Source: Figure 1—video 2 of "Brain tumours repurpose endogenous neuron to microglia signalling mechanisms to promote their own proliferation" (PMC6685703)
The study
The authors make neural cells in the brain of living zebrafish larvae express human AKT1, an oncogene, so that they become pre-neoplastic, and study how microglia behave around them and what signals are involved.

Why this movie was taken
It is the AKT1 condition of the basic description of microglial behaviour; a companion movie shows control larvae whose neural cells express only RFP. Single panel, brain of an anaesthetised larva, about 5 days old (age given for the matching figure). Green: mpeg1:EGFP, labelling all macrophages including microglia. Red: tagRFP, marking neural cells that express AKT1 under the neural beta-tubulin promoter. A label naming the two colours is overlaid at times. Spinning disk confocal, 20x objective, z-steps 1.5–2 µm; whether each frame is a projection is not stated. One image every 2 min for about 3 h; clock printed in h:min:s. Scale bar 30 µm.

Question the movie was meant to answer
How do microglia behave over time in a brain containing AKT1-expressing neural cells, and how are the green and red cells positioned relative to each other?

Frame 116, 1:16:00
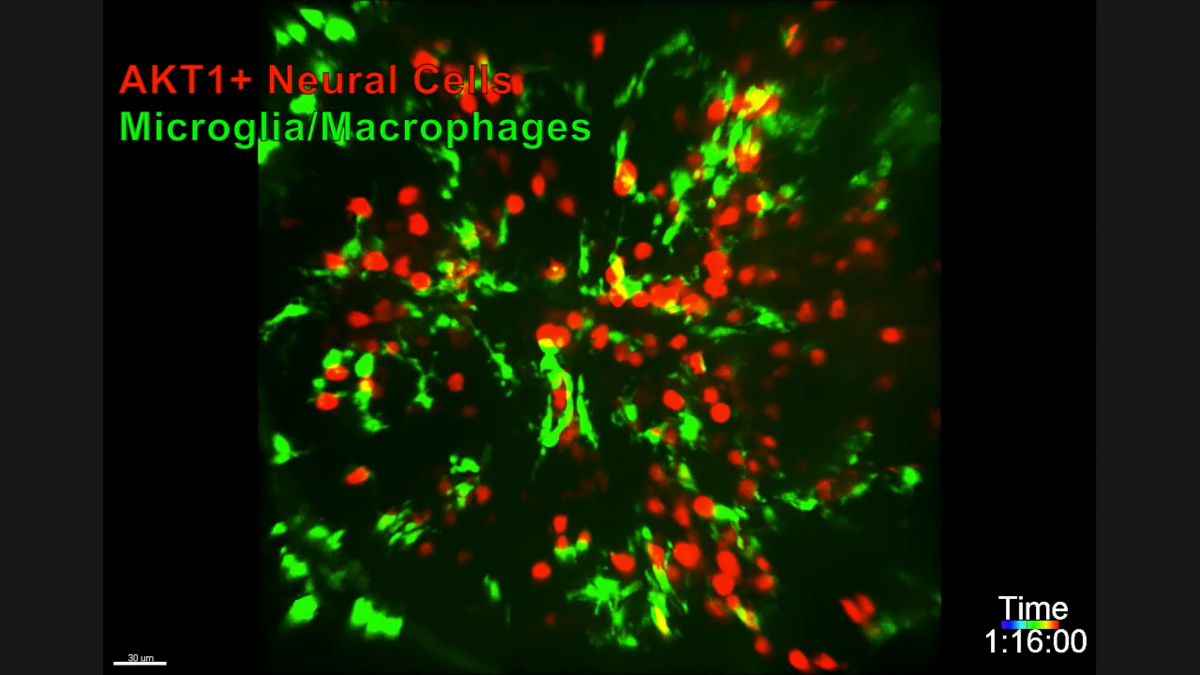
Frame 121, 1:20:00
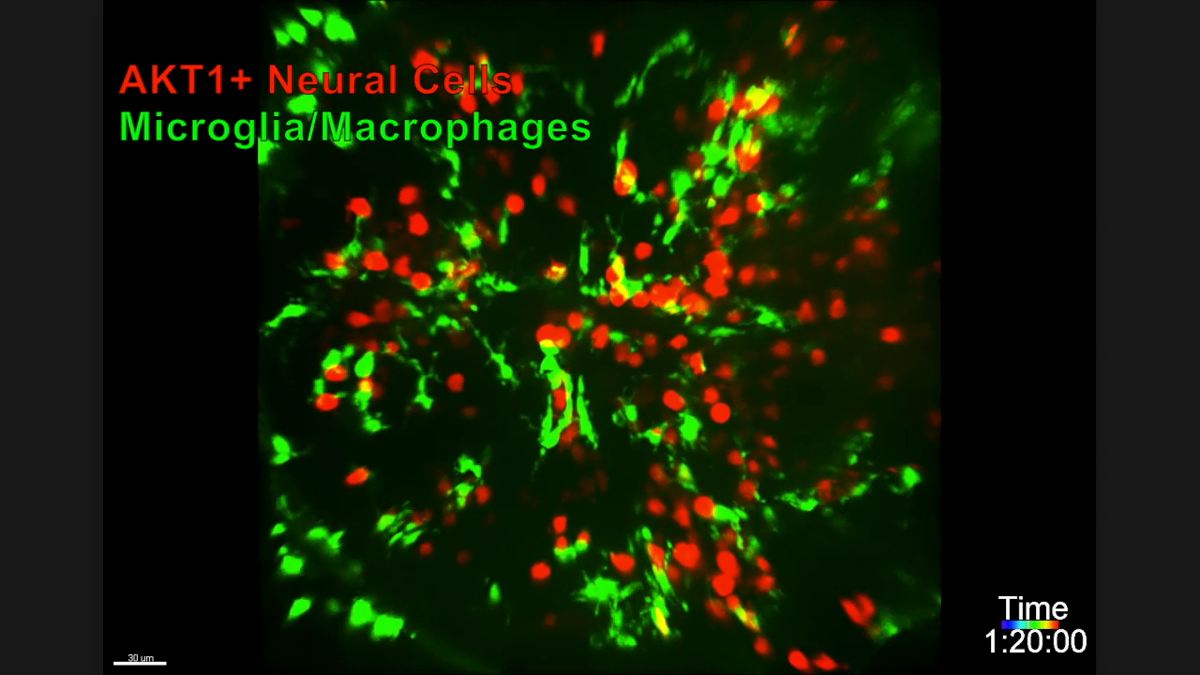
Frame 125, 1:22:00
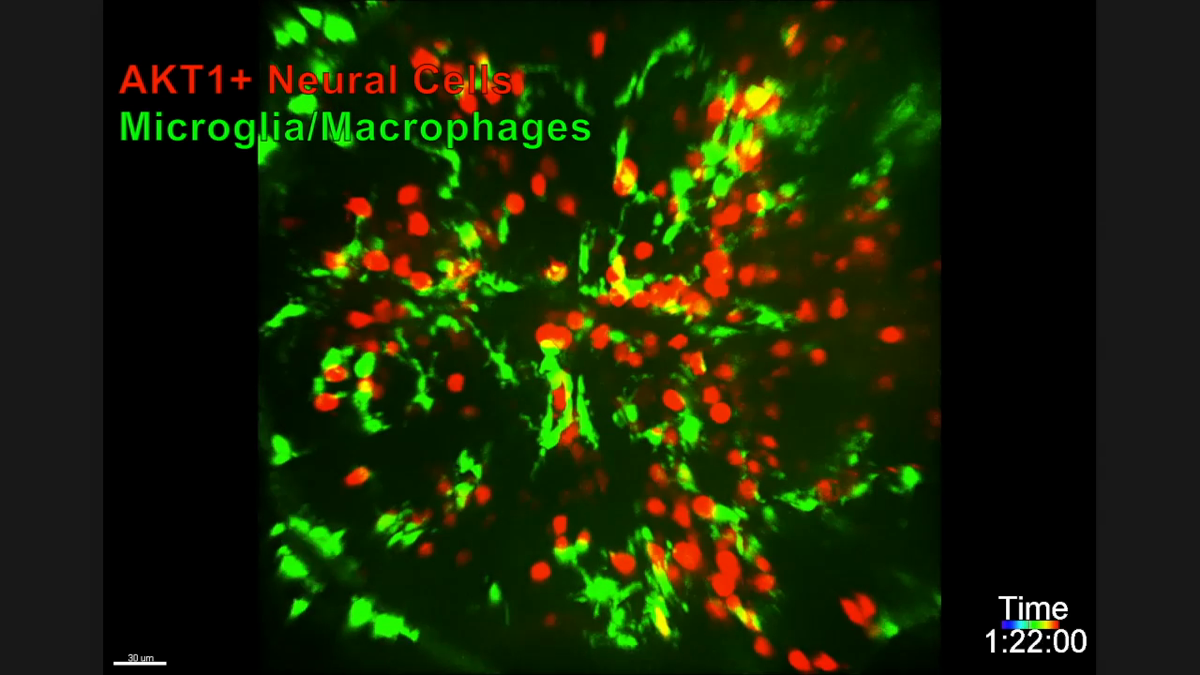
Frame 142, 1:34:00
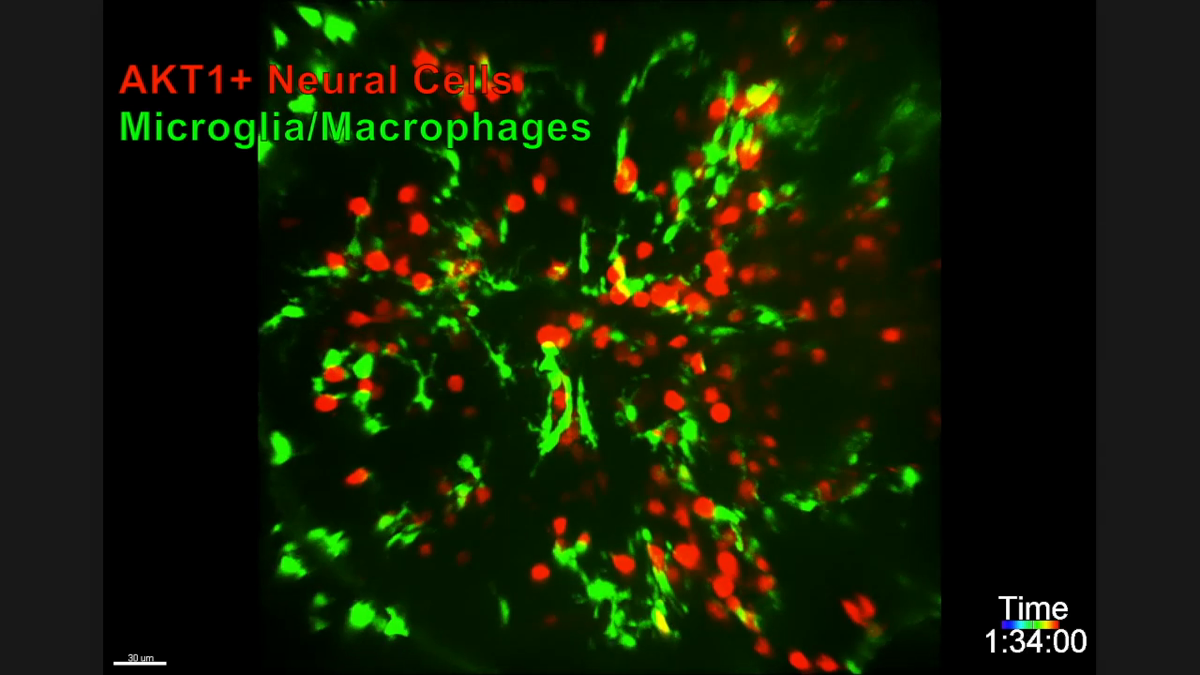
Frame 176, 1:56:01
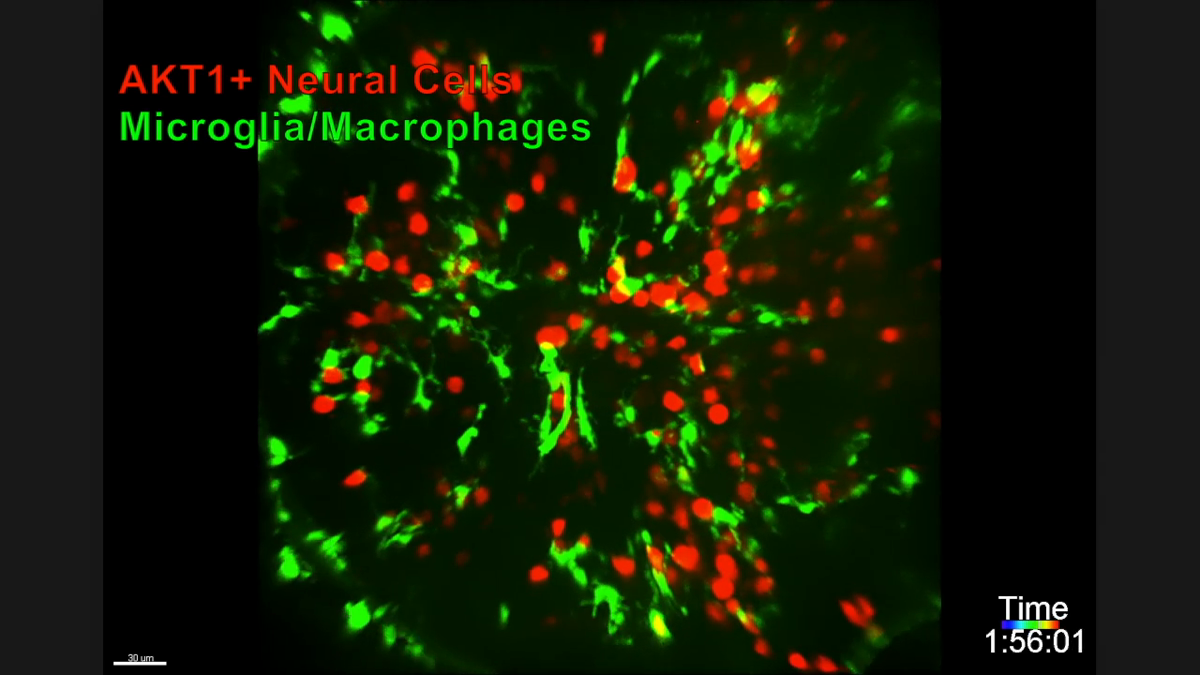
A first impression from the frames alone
Long-lived cap that neither engulfs nor quickly aborts, then lets go as the microglial cell reverses its polarity. Seen: a small knob spreads into a cap on the AKT1 body by about 1:08, shrinks slowly for roughly 50 min, then slides off sideways. From 2:20 to 2:42 the tip shrinks to a stub while the opposite base enlarges. The AKT1 body stays whole. Known: aborted phagocytic attempts by zebrafish microglia normally resolve in minutes. Inference: recognition may be held in an adhesive state without commitment ('frustrated' sampling), and release may depend on a competing front at the base, perhaps through centrosome or membrane allocation. This could be one cellular mechanism behind prolonged contact with pre-neoplastic cells.

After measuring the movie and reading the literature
Brain immune cell seems to swap its grip
In one event in one living fish brain, what looks like a single elongated microglia-like cell held a pair of cancer-prone cells for over an hour, let go without eating them, and shifted its bulk to its other end, over a different group of cancer-prone cells.

Three limits come first. This is one event in one larva. The movie has no depth, so one-cell identity and true membrane contact cannot be tested. And the automated contact test did not show that long contacts ending in release exceed chance overlap, or differ between AKT1 and control.

Within those limits the first reader described the event well. A knob on a microglia-like cell touches an AKT1 doublet, spreads into a cap at 64-68 min, keeps broad contact for about 80 min, and leaves the doublet intact. Three corrections: the target is two cells; part of the cap's slow shrinkage is display fading; and at 120-140 min the tip slides round the doublet and grows past it before withdrawing.

From 138 to 176 min the upper part falls from 1051 to 400 pixels and the lower part grows from 521 to 917, while the sum falls 9%; the middle swells first. Tip and base areas oppose each other in 16 of 16 settings after 100 min, more weakly before. Opposite areas are expected whenever a body moves along this axis, so they describe a shift rather than prove one cell. At the base, green spreads over dim AKT1 cells whose red is covered, not lost. One bipolar cell shifting its bulk between contacts is the simplest reading; two cells remain possible because of a cleft below the head and a thin strand beside the base.

The proposed causes are untested. The cap loses more than half its overlap by 144 min while the base is still at baseline, which speaks against a base front pulling the tip away. But half-times overlap, and at the highest threshold the base leads by 2-4 min, so the order is not settled. Frustrated phagocytosis and centrosome allocation need markers that were not imaged; zebrafish branches lacking the centrosome do fail to engulf dying neurons (PMC9674339).

Long contact is not confined to AKT1: in the control movie one cap between two RFP cells lasts over an hour, and one microglial body moves off a control cell. The full sequence was seen in none of three other movies.

The source paper reports long contacts and counts them, without their duration or end. Its predecessor describes surfaces moving round AKT1 cells for hours and microglia contacting several of them (PMC5821457). What remains new is the measured end of one such contact with the bulk moving to the other end. Optical sections with membrane and nuclear labels, over many contacts in AKT1 and control larvae, would settle it.

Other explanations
1. Two cells, the upper withdrawing while the lower separately spreads: about 25%. For: cleft under the head, crowding, no depth. Against: bulge in the shared trunk between the two changes, total area within 9%. Area correlation alone cannot exclude it.

2. Frustrated or aborted phagocytosis held in an adhesive state: about 10%. For: cup-like cap, intact target. Against: sliding over the surface matches contacts described with live AKT1 cells, and 1 control cap is also long. No death or cup marker, so untested.

3. Depth, focus or display artefact: about 5%. For: saturation, fading, a brightness jump near 82 min, the doublet's rotating axis. Against: same change at thresholds 90-220, stationary neighbours, no matching change in the adjacent strand.

Mechanisms inside any of these (competing front, centrosome or membrane allocation) are untested. AKT1-specific holding is not shown.

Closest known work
Nearest: PMC5821457 (Chia 2018, passages opened). Same model; microglia flatten against AKT1 cells and move their surfaces around them for hours, others extend and retract between several AKT1 cells; no phagocytosis seen. What is left as new: the measured end of one long contact, with bulk shifting to the opposite end over another AKT1 group.

PMC5124743 (Hamilton 2016, passages opened): zebrafish microglia lie flat on U251 glioma cells for hours while sliding; short contacts with several cells. Transplanted cells; no reversal described in those passages.

PMC9674339 (Möller 2022, passages opened): about 40% of phagocytic attempts abort; branches that do not recruit the centrosome fail to engulf. Apoptotic targets; no such markers here.

PMC9306864 (abstract in search only): HRasV12 cells make microglia amoeboid, less motile and less phagocytic.

PMC6391022 (abstract in search only): germ-cell blebs fill by redistribution at constant cell volume, a distant precedent.

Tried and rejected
Results against my reading or inconclusive:

Contact duration by segmentation with shifted-green nulls: runs of 60 min or more in 39% of 41 AKT1 cells (22-37% shifted) and 27% of 15 control cells (13-47% shifted). Contacts of 40 min or more that ended by release inside the movie: 2 in AKT1 (1-5 shifted) and 0 in control (0-3 shifted). Long-contact-then-release is therefore not above chance overlap; I did not check whether the studied doublet is one of the 2.

Base growth drives release: not supported, but not firmly excluded, because at threshold 220 the base half-time precedes the tip's by 2-4 min.

Lag tests: smoothed differences peaked with the base lagging 4 min (r = -0.53); unsmoothed ones were weak and inconsistent. No lag claimed.

Cap causes the doublet's turning: rejected, turning begins before the cap. Engulfment at the base: not shown, red total constant. A check stopped on a memory error.

